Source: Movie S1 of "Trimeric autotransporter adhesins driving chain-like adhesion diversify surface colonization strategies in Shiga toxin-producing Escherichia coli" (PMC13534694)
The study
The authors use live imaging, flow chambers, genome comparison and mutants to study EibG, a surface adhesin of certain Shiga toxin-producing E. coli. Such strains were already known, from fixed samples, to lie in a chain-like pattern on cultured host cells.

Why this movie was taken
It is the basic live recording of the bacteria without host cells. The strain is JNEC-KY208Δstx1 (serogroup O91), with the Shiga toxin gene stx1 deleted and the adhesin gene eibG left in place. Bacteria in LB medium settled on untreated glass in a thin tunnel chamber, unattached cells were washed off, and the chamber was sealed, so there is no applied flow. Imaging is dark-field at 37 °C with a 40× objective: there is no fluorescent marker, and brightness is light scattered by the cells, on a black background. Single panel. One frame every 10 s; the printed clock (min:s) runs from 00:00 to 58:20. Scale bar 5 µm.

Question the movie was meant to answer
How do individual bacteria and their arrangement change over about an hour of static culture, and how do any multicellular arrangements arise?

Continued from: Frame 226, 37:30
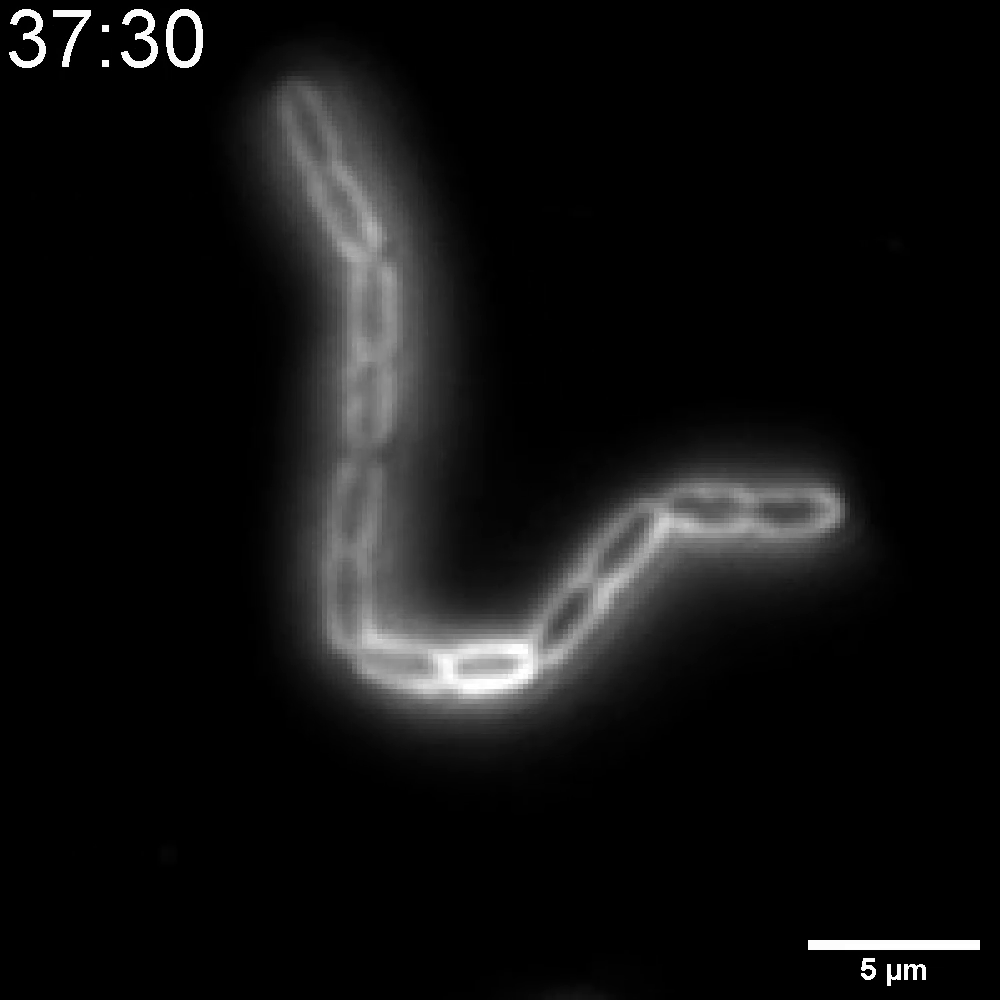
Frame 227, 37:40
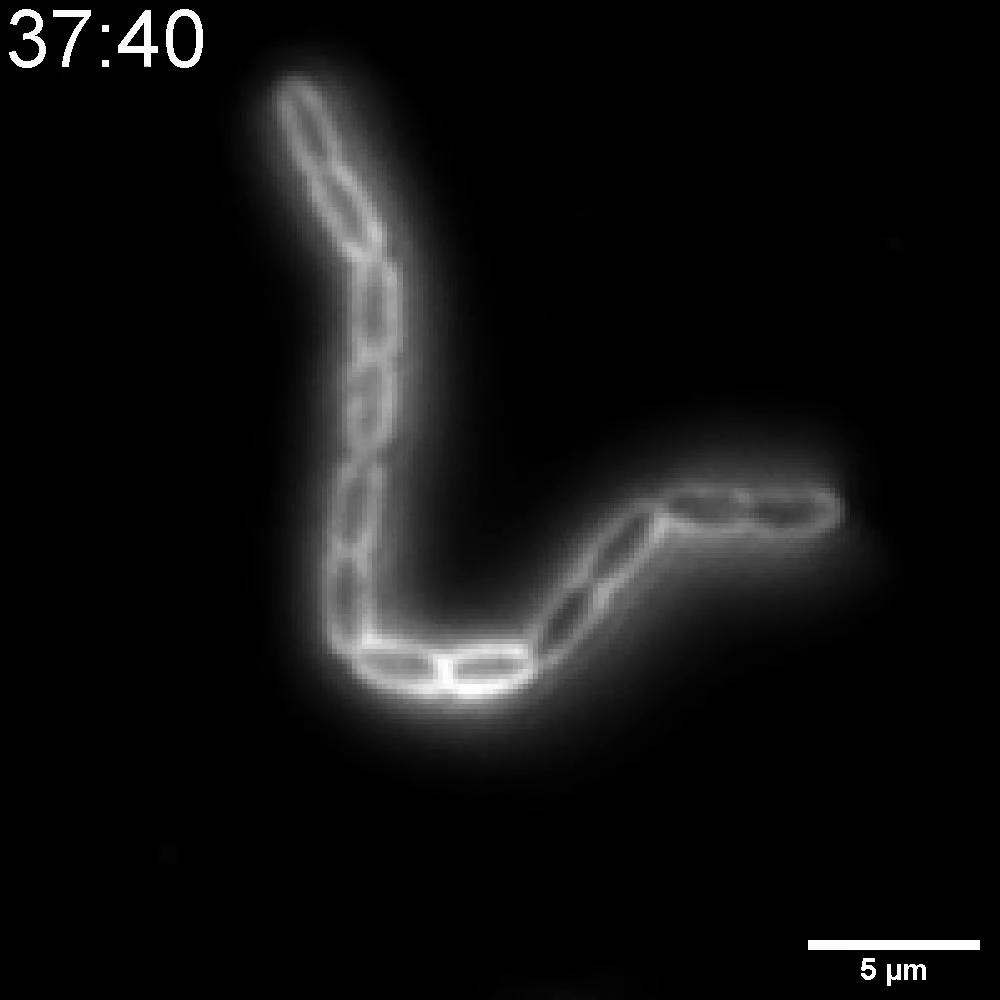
The chain does not visibly grow, divide, break or gain a cell in these 10 s. At a doubling time of 20-25 minutes, each older unit should lengthen by only about 0.02-0.03 µm, too little to resolve. The joints and both chain ends stay where they were, so bending comes from gradual growth rather than sudden slips between poles.

The cells of the free arm sharpen while the anchored pair dims, all between two successive frames and without any sideways shift. This is most probably a refocus of the microscope rather than a movement of the cells. It does carry one biological fact: the two arms lie at different heights, so the chain is not flat on the glass, and apparent lengths can be shortened by tilt.

The clearer view sharpens the boundary between the two compartments of the middle sister nearer the free end, in keeping with a cell near or past division. Twelve compartments can now be followed end to end, though dark-field cannot show that every septum is complete.

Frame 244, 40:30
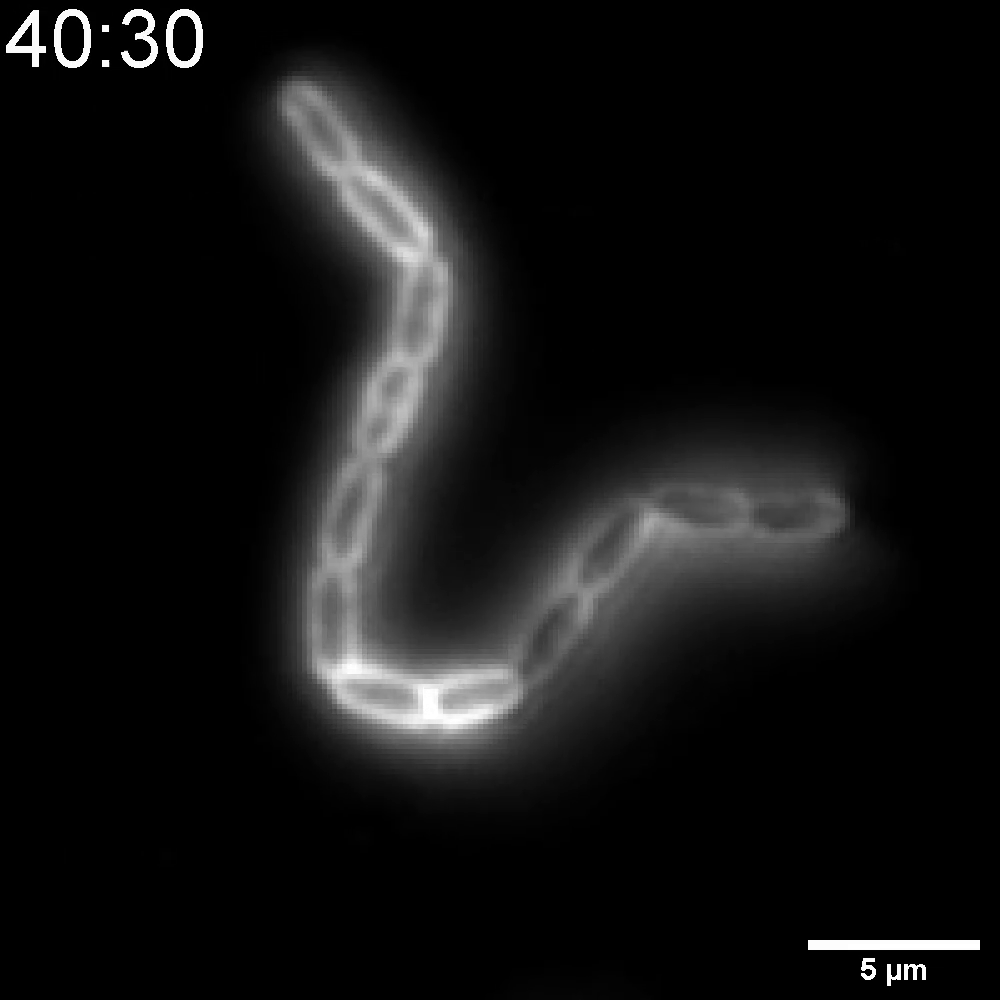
The twelve-compartment chain keeps lengthening between its holds, but the added length now feeds a second buckle in the free arm. Total length rises about 8% in under 3 minutes, a doubling time near 25 minutes, with no break or recruit. While the free tip stays put, the joint between the first and second older units moves steadily inward by about 1.5 µm and its bend grows from about 30° to 45°, opposite in sense to the main elbow. That elbow shifts less than 1 µm and folds no further, so the chain is becoming S-shaped, probably because the already tight elbow or drag along the arms makes the straighter stretch easier to bend.

Younger joints share the rotation: the second unit's halves now meet at about 20°, and those of the middle sister nearer the anchored pair at about 25°. This strengthens the case for complete septa there, with sister poles still linked. The anchored outer unit extends slightly at both ends while its mid-joint stays still, placing its hold near that joint.

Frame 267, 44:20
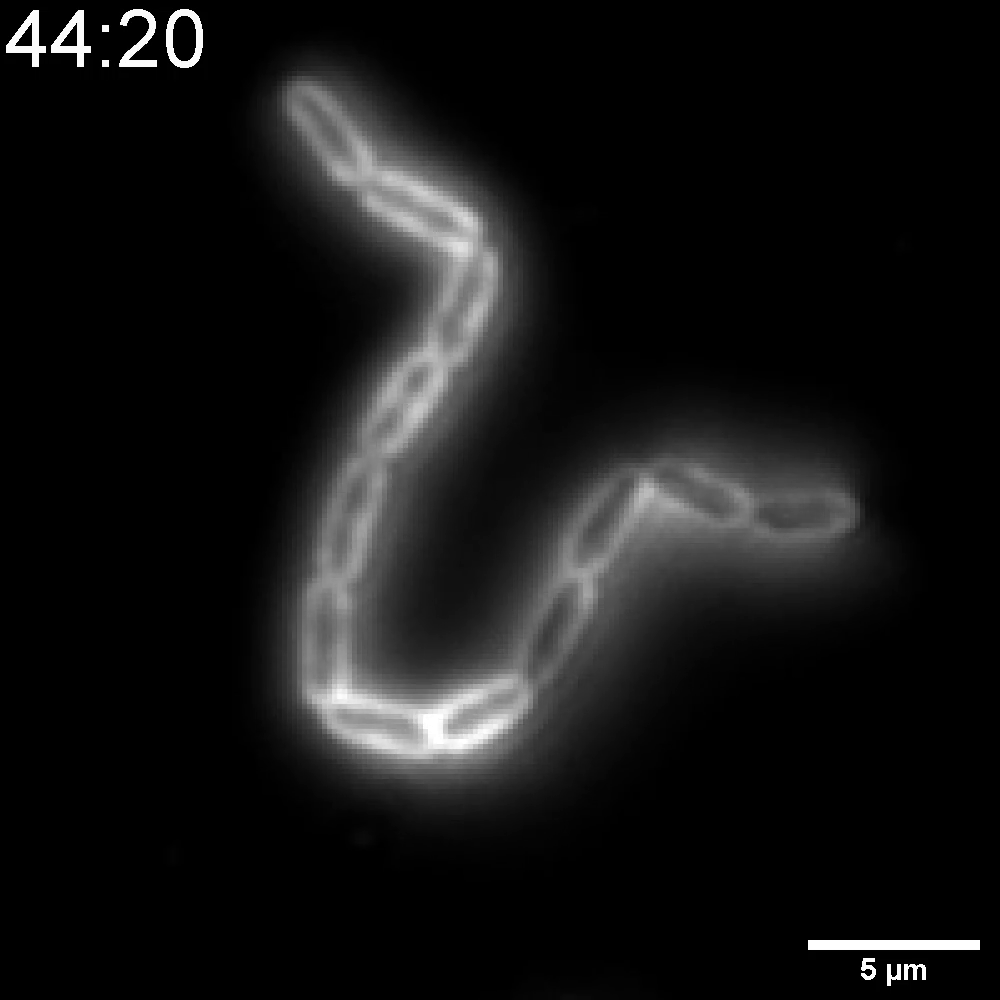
The chain is now folding at three places at once, as all twelve cells elongate between two nearly fixed ends. Mean cell length rises from about 3.0 to 3.4 µm, total length by about 11%, a doubling time again near 25 minutes, with no break or recruit and no clear third-round waist. The second buckle absorbs most of the extra length: the joint between the first and second older units moves inward by about 1.4 µm and sharpens from roughly 50° to 75°, while the main elbow moves about 1 µm and hardly folds further.

The anchored pair's shared joint also sharpens, from about 50° to 70°, as the outer unit's inner half pivots about 15° on its mid-joint. The free-end unit, nearly straight before, bends by a similar amount. Both septa are therefore probably complete, with the sister poles still linked. The outer unit's terminal cell hardly turns, so it is probably the one held to the glass.

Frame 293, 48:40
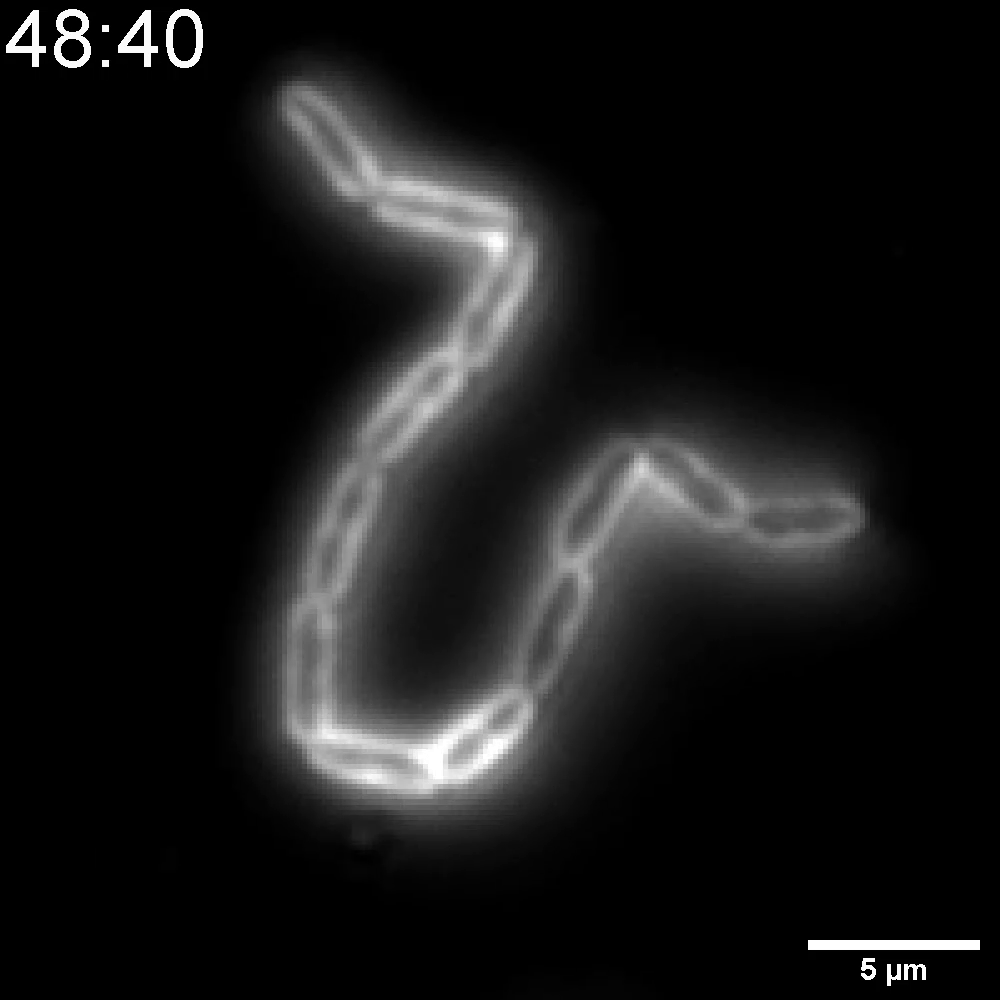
The chain packs nearly all its new length into sharper folds, and some cells begin a third division round. Mean cell length rises from about 3.4 to 3.9 µm and the total from roughly 41 to 47 µm, a doubling time near 23 minutes, yet the two chain ends separate by only about 0.3 µm. This supports buckling between held ends. No link breaks and no cell joins.

The second buckle and the anchored pair's shared joint both bend from about 75-80° to 95°. At the latter, the outer unit's inner cell pivots another 15° while the terminal cell hardly turns. The main elbow moves about 1.2 µm without folding further; the neighbouring sister joint bends instead, from about 40° to 50-55°. Even past a right angle, cells stay tip to tip, so any adhesion along their sides does not yet win over the polar links.

The middle-sister cell next to the anchored pair now shows two dark zones and slight narrowing, and the anchored terminal cell has a shallow waist, probably early constrictions.

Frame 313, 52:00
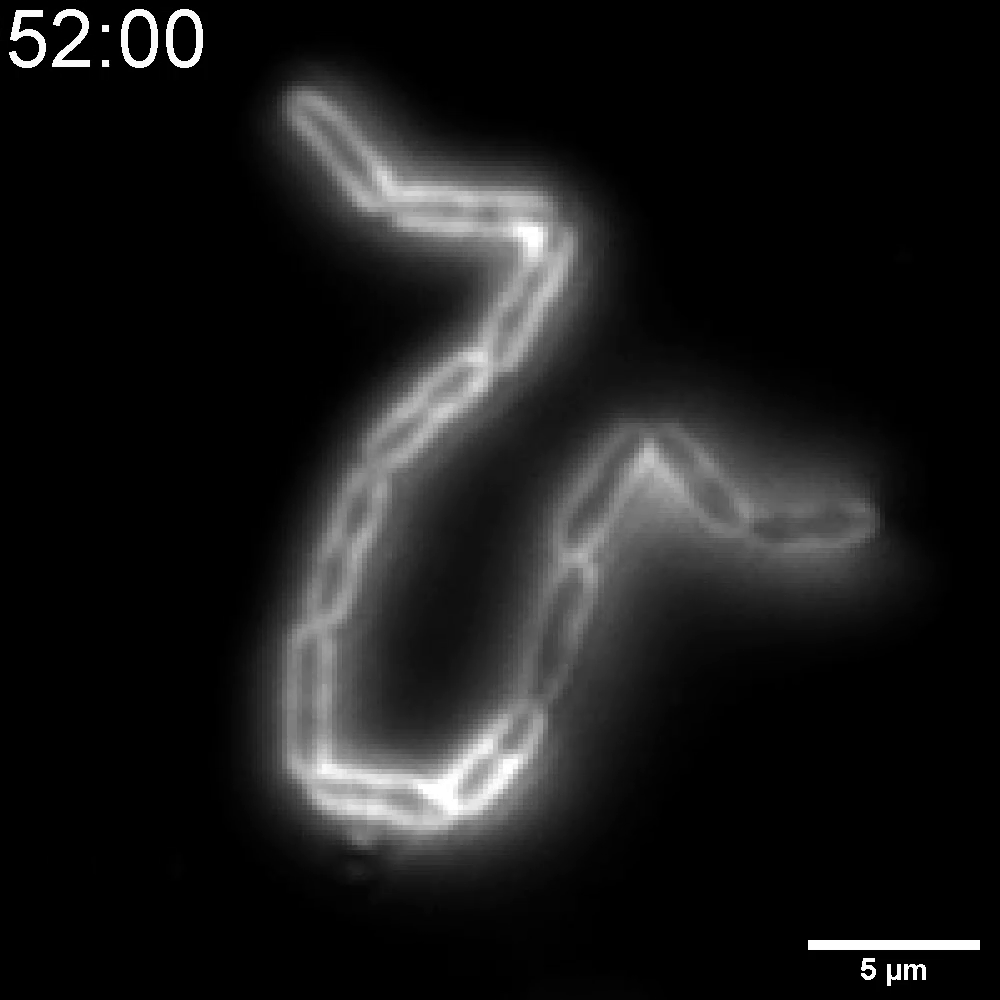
The third division round is spreading through the chain while its twelve cells keep elongating between nearly fixed ends. Mean cell length rises from about 3.9 to 4.3 µm, roughly 9% in 3 min 20 s, so growth still doubles in about 25 minutes. No link breaks and no cell joins.

The middle-sister cell beside the anchored pair leads: its two dark zones are now more distinct compartments with a bright band across the waist, probably septation well under way, though the halves remain in line and give no hinge test yet. Several free-arm cells also show paired zones and clearer waists, while the longer cell just beyond the leader stays smooth, so synchrony is weakening.

The ends separate by only about 0.2 µm, whereas the main elbow and second buckle each move outward by about 1 µm. The second buckle tightens most, from about 95° to nearly 110°, and smaller bends at other joints share the strain. Its cells still stay tip to tip, so the polar links withstand this sharper folding.

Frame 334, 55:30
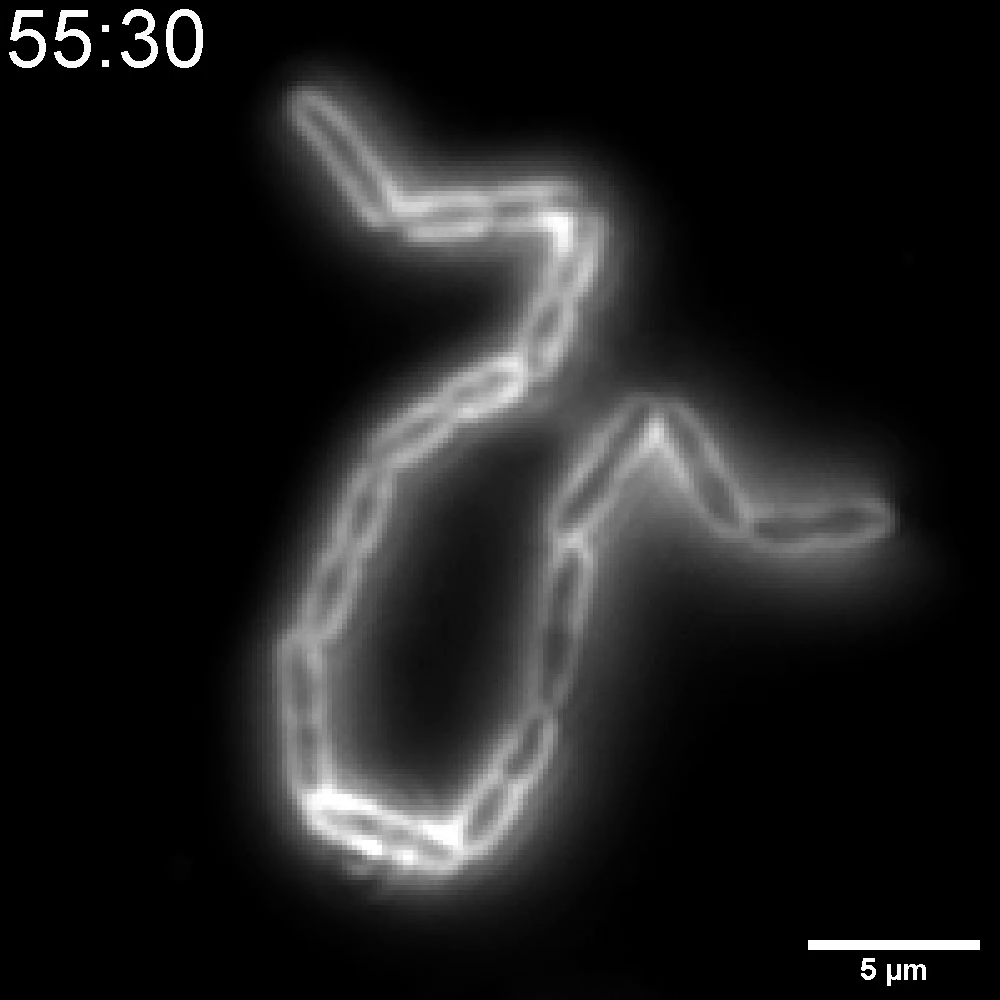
The third division round is now well advanced, and sister cells are again staying joined. The leading middle-sister cell beside the anchored pair is pinched into two distinct compartments, and four free-arm cells, all behind the still smooth tip cell, have deep waists. Two of these cells now bend at mid-cell by roughly 10-20°, so they have probably finished or nearly finished septation. The anchored pair lags, with only shallow narrowing.

Total length rises about 12-13%, a doubling time near 20 minutes, while the ends separate by only about 0.4 µm. That small gain comes from the anchored terminal cell, whose outer pole extends past the nearly still joint at its inner end, so the hold there lies nearer that joint than the chain's tip. Strain shifts between hinges: the second buckle stays near 110° and the main elbow opens from about 75-80° to 65-70°, while the joint beyond it sharpens from about 60° to 75°. Poles can therefore rotate both ways, which favours a flexible link over a fixed bend. Buckling brings the two arms closer, from about 4 to 3 µm, but they do not touch, so side-to-side adhesion remains untested there.

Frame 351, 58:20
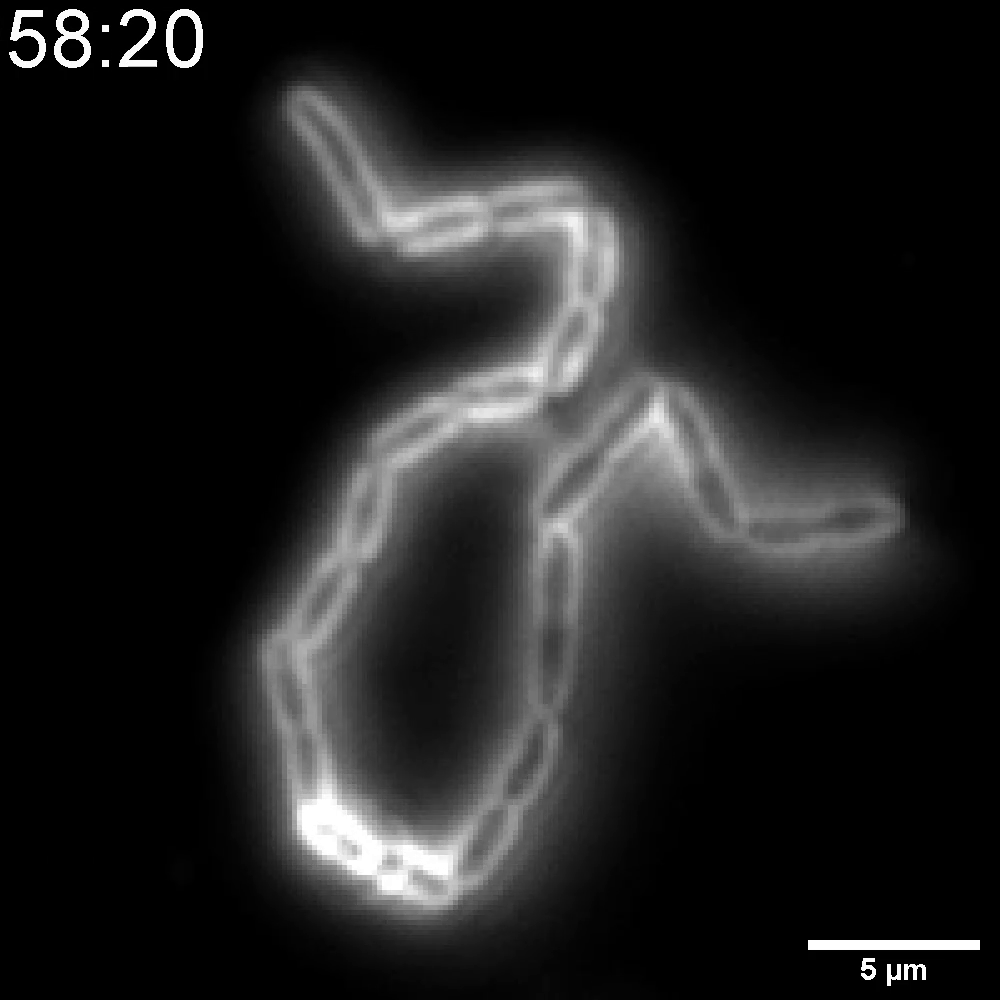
The third division round keeps spreading, and the chain ends the movie unbroken. The cell just past the main elbow resolves into two compartments within about a minute, near 56:30. It has probably nearly divided, but it also scatters much more brightly and stops gaining apparent length while its neighbours lengthen, so it may be tilting off the glass; the growing elbow has just pushed it over a small fixed speck, which could lift it or distort its outline.

Six of the twelve cells now look two-part, while the free-tip cell is still smooth. The free-arm cell before the elbow region bends at mid-cell from about 10° to 25°, favouring a completed septum with linked poles. Length rises about 8%, a doubling time near 25 minutes, with both ends almost fixed. The main elbow opens to roughly 50-55° as its neighbouring joints sharpen. The arms close to little more than 1 µm without touching, so lateral adhesion there stays untested.

Over 58 minutes, three cells became twelve and began the next round with no visible recruit. Here chains grow by daughters staying attached at flexible poles; whether EibG is the link needs the mutants.

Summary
This movie shows one chain of E. coli growing by elongation and division while its cells stay joined at their poles. Three pole-to-pole rods (00:00) lengthen, constrict between probable nucleoids, and form six cells by about 14:40. A less synchronous second round begins near 29:20 and gives twelve compartments by 37:30. A third begins near 48:40, and six of the twelve cells look two-part at 58:20. Total length rises from about 13 to 60-63 µm. It doubles roughly every 20-25 minutes, except for an apparent lull from about 18:00 to 29:00, when it gains only about 12%. Growth then returns to its early pace, so sealing the chamber does not stop it; whether the lull is real or partly tilt is unresolved.

The joints are strong but flexible. The chain swings early, but from about 20:00 its far tip hardly moves, and near the other end one joint stays almost fixed. Growth between these holds buckles the chain, first at the middle sisters' joint, then in the free arm (from about 40:00) and at the anchored pair. Poles bend to about 110° without sisters sliding alongside. At the end, the two arms nearly enclose a loop.

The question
The movie answers the question partly. It shows clearly that this chain grows by retaining daughters after division, not by recruitment: three cells become six, then twelve, with no visible gain, loss or break (00:00, 14:40, 37:30, 58:20). Bending at new joints (22:00, 37:30, 48:40) argues against rigid, unseptated filaments, although residual envelope links remain possible. The arrangement changes from a short chain to a folded one because growth buckles it between held points.

The origin of the first trio is unseen, so common ancestry is not proven. Few other cells were available to join, so recruitment was barely tested. With one chain and no mutant, the movie cannot assign the link to EibG. In other work, E. coli made to express EibG formed chains, and the tagged protein was enriched where cells touch pole to pole (PMC12511318), which makes EibG a plausible link.

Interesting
1. The end cells divide late. Interior cells lead the second and third rounds, and at 58:20 the tip cell is still smooth while its sister looks two-part. The first round does not fit, since the free-end rod had the clearest early waist. Surface attachment or inherited old poles could delay division. Confidence is low: few cells, and tilt distorts length. Track many lineages with FtsZ and membrane markers.

2. The two holds differ. The free arm's old outer pole stays within about 0.3 µm from 20:00 onward. At the other end the old outer pole moves outward by about 2.6 µm from 22:00 as its cells lengthen, while from 37:40 to the end the joint within the outer unit stays nearly still. Old poles are therefore not always the anchor, which weakens the idea that they simply carry more surface adhesin. Confidence is moderate for the holds, low for the cause. Label EibG, map its distribution, and image contact with the glass by TIRF or interference reflection.

3. Polar joints rotate both ways yet resist sliding: the anchored pair's shared joint reverses its bend between 14:40 and 22:00, and the main elbow opens after 52:00 while others sharpen. This suggests a localized adhesive patch that can rearrange, in line with the polar enrichment of EibG seen elsewhere (PMC12511318), though preserved septal envelope could act similarly. Confidence is moderate. Compare eibG and amidase mutants, test cytoplasmic separation by photobleaching, and pull joints with optical tweezers.

